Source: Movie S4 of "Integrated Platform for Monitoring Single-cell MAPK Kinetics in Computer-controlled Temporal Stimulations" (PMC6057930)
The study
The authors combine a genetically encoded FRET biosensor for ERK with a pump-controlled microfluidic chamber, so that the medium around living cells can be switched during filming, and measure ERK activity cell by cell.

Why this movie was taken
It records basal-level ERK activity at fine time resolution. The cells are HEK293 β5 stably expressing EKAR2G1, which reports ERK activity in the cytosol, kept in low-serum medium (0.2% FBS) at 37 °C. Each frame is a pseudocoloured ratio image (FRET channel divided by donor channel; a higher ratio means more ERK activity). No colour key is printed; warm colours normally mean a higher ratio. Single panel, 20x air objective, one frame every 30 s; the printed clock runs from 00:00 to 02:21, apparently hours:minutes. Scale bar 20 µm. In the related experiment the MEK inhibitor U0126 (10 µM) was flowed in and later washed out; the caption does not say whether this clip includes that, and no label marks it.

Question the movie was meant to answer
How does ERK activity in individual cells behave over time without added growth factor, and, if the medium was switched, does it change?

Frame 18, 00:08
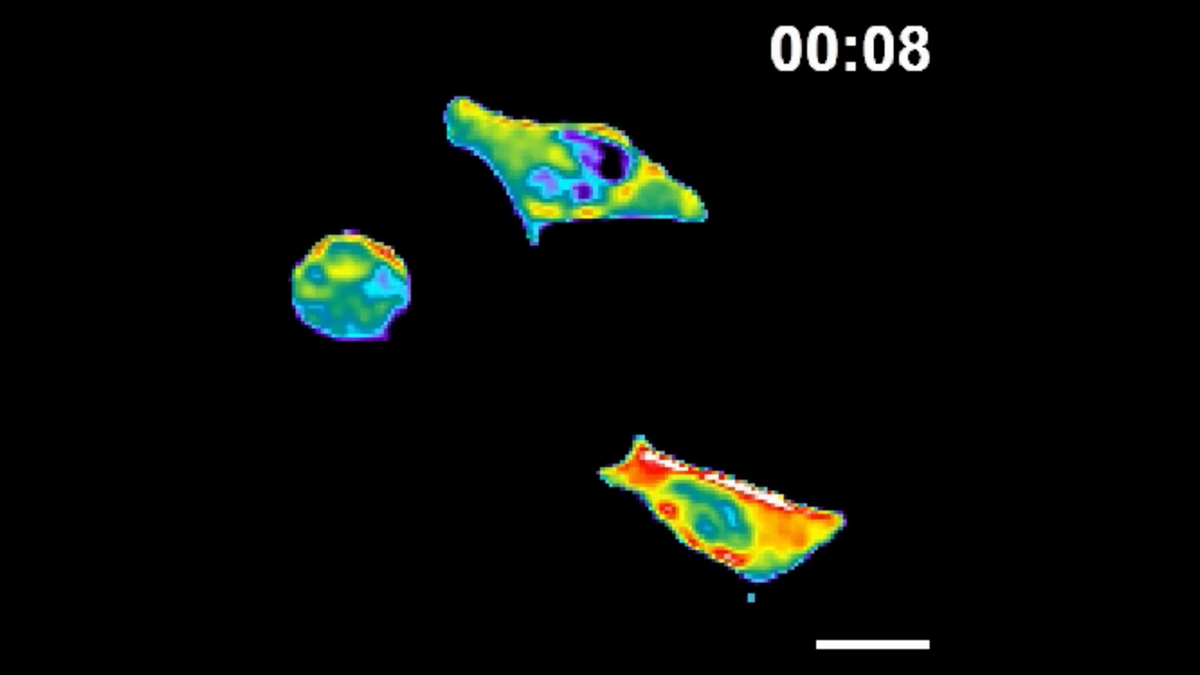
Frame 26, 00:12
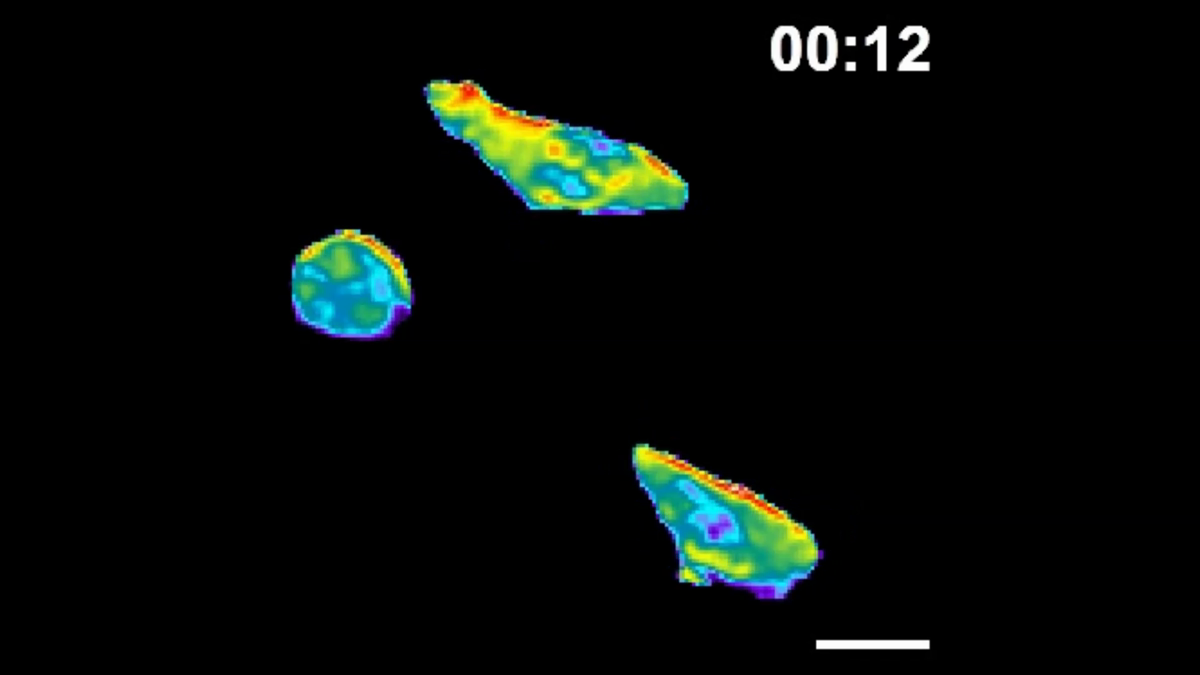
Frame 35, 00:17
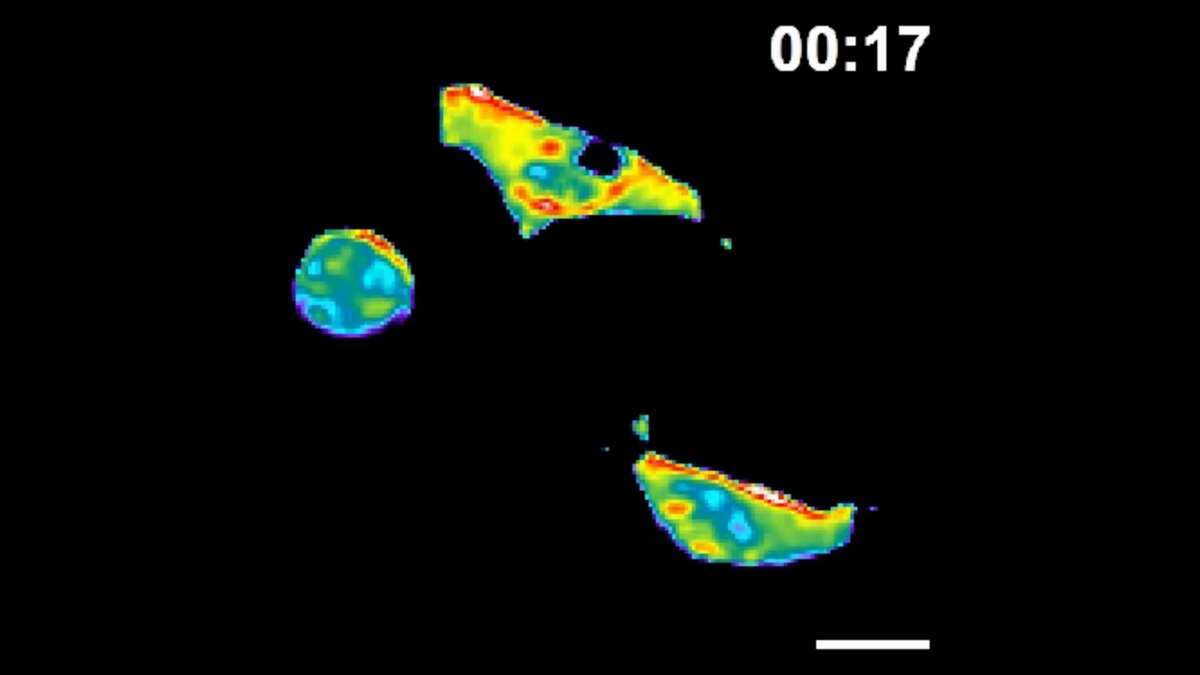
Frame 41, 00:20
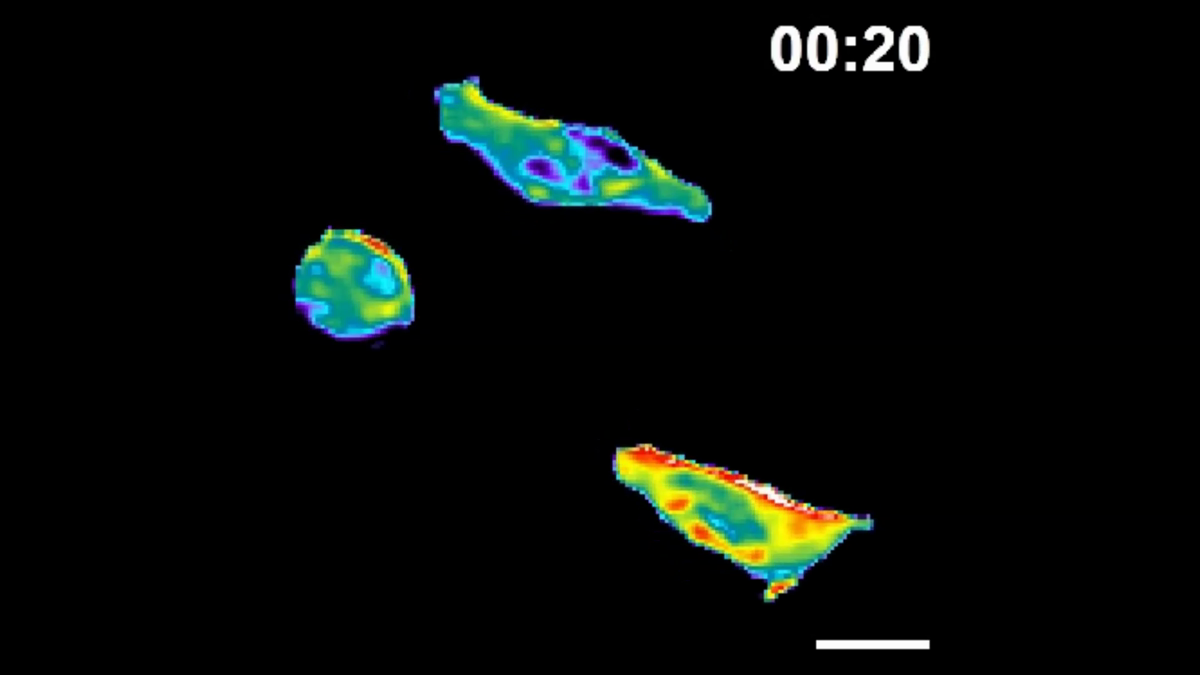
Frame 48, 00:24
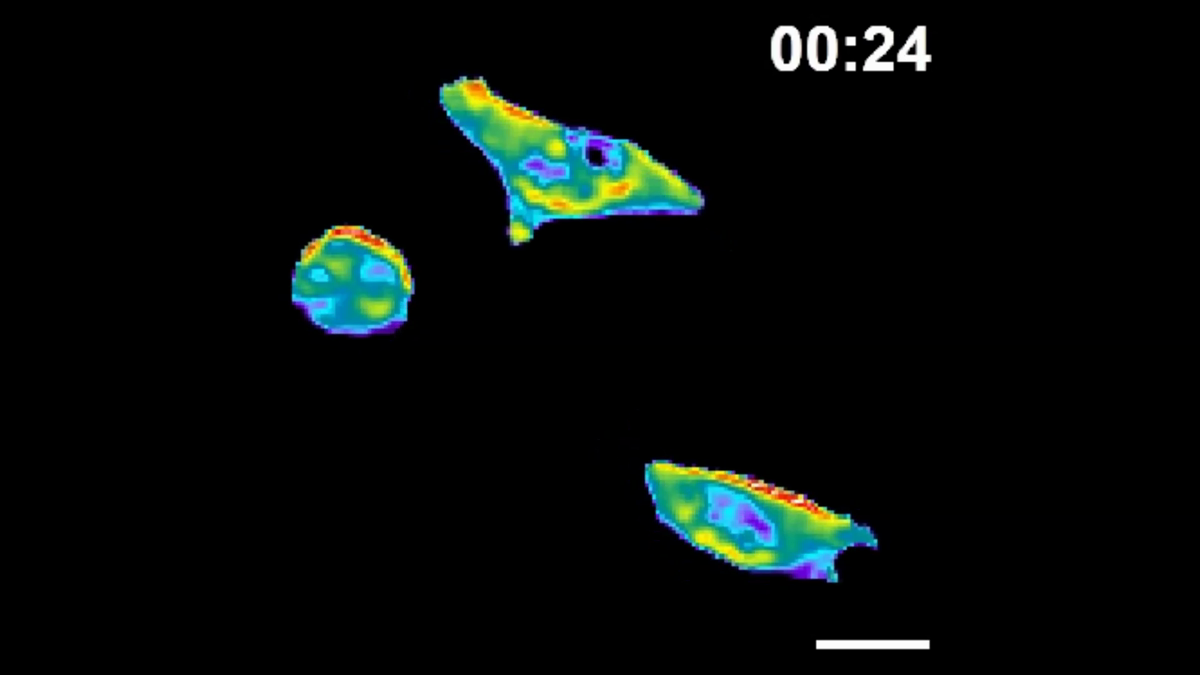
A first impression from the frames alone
The first three ERK pulses each coincide with a forked or lobed process growing again at the same end of the cell. Frames: a forked process is present at this end at 00:07-00:08. It is gone at 00:11-00:15, returns as a speck at 00:17 and a spike plus lobe at 00:19, and is gone by 00:23-00:28. It returns as a thin process plus speck at 00:30 and a broad lobe at 00:31, and is gone by 00:35. Those appearances match the pulses near 00:08, 00:19 and 00:31. The fourth pulse (00:43-00:47) instead has a small peak at the opposite end. The earlier notes judged protrusion and ERK only loosely linked because they pooled all sites, so a site-specific link could have been missed. Established: protrusions can trigger ERK pulses in other cells, and ERK can promote protrusion. Inference: one reusable site, perhaps a retained adhesion or retraction fibre, may exchange signals with the ERK pathway. Specks appear at about the time the ratio rises, which could mean the process leads, but a thin process might only become detectable then.

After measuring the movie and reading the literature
Cell end regrows with three ERK pulses
In one resting cell, three of four large bursts of the growth-signalling enzyme ERK came as the cell pushed a lobe out at the same end, a clear but single example of a published link between cell protrusions and ERK bursts.

Resting cells show spontaneous bursts of ERK activity. The first reader proposed that in the lower spread cell the first three bursts each came with a process regrowing at the same end, and that one reusable site might exchange signals with ERK.

Untested here: without raw intensity, a membrane marker or an adhesion marker, neither a retained adhesion nor the causal direction can be examined. The nearest available repeat, the other spread cell, was negative (r = 0.45, p = 0.15).

The observation itself holds. A fork, a spike with a lobe, and a broad lobe grow at the upper-left end with the first three bursts and then withdraw. With repeated frames removed and ERK measured only in the interior, the tip gains 6-11 µm each time. The two directions facing that end track ERK best (r = 0.71; p = 0.005 over sixteen directions), and dropping any pulse leaves r at 0.67 or more. All four upper-left extensions fall near a large burst, though such windows cover a third of the time; extensions at the right end match in one of four and at the lower left in none of three.

Several measurements weaken the one-site idea. The fourth large burst brought specks but no lobe, and the minor burst at 38.6 min had none. The lower edge also extended near bursts in three of five events. The end stayed slightly occupied at low ERK around 35-36 min. Tips in the three bursts lay about 7 µm apart: the same end, not the same point. During MEK inhibition the process reached even further with ERK low, so high ERK is not needed for it.

Which comes first is undecided. Half-rise times agree within 0.3 min in two bursts, ERK is earlier in the third and later in the fourth, and the display mask hides thin parts.

The source paper plots the pulses and their loss under inhibitor (Fig. 4; Fig. S2) but does not discuss shape. The coupling was published the same year in other cell lines: localized protrusions accompany spontaneous ERK pulses, without time separation for a FRET reporter, and persist under MEK inhibitor (PMC6220176). There, protrusions arose at different places; return to one end in one cell is all that remains.

I judge this a probable single-cell example of a known coupling in HEK293. The evidence is three of four bursts in one cell, chosen after viewing, and no wider claim is made.

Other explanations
1. Mask or visibility effect: brighter FRET reveals a process that is always there (about 15% as the main cause). For: detached specks imply an unseen connection; mask rule not stated; a membrane marker would be needed. Against: the lobes are thick; the lower-left flank moves oppositely (r -0.53); the process is visible under U0126 at the lowest ratio. It certainly limits lead/lag.

2. Chance alignment of slow cycles, or a site picked afterwards (about 10%). For: one cell, 3-4 events, no correction for choosing this cell. Against: p = 0.005 over sectors, leave-one-out stability.

3. Misregistration, focus or motion giving a false ratio pulse (about 5%). For: donor and FRET taken one after the other, and the round cell's small index changes correlate with its mask area (r = 0.83, partly shared drift). Against: core pixels lie away from edges; pulses vanish under U0126 (sd 0.057 to 0.007) while edges still move.

4. ERK drives the protrusion (a direction within the best explanation; untested). For: core half-rise level or earlier in pulses 1-3; mean edge speed lower under U0126 in most sectors (for example 3.11 to 1.03 µm/min), but confounded with lower mask area and time. Against: tip earlier in pulse 4; extension under U0126; PMC6220176 found protrusion frequency unchanged by MEK inhibitor.

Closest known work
PMC6220176 (opened, passages around keywords; Nat Commun 2018), the nearest. Same: spontaneous ERK pulses accompanied by localized protrusions, no time separation when ERK is read with EKAR, protrusions tied to adhesion, protrusions continue under MEK inhibitor, Rac photoactivation done. Differs: MCF7, SKOV3 and HeLa cells rather than HEK293; protrusions at different areas of the perimeter. Left as new: only the return to one end, in one cell.
PMC4167701 (opened, passages): lamellipodia cycle and run up filopodial adhesions; a possible mechanism for a lobe following a tether; no ERK in the passages read.
PMC4670727 (opened, passages): EKAR2G PC-12 study; no protrusion-pulse coupling in the passages read.
PMC9573968, PMC6387119: search results only, reviews.

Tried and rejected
Fixed-box count alone: confounded by body movement (r = 0.60 with core; box fills under U0126), so a body-centred sector analysis was added. Uniform mask dilation: rejected, since high-ratio frames gain 3-6 µm at the upper-left end but lose 1-2 µm at most left/lower-left sectors; whole-cell mask area still rises (495 to 546 µm2). Lead/lag by half-rise: inconsistent. Pulses after washout: tip 20.6 to 24.6 and 21.8 to 26.1 µm, half-rise 1 min after and 0.4 min before ERK, no fork or lobe seen in the first; r = 0.45 over 24 min. A spike at 1.6 min appears while ERK is falling. A one-pixel speck at 36.0 min occurs at low ERK. EGF panels: no useful site test.

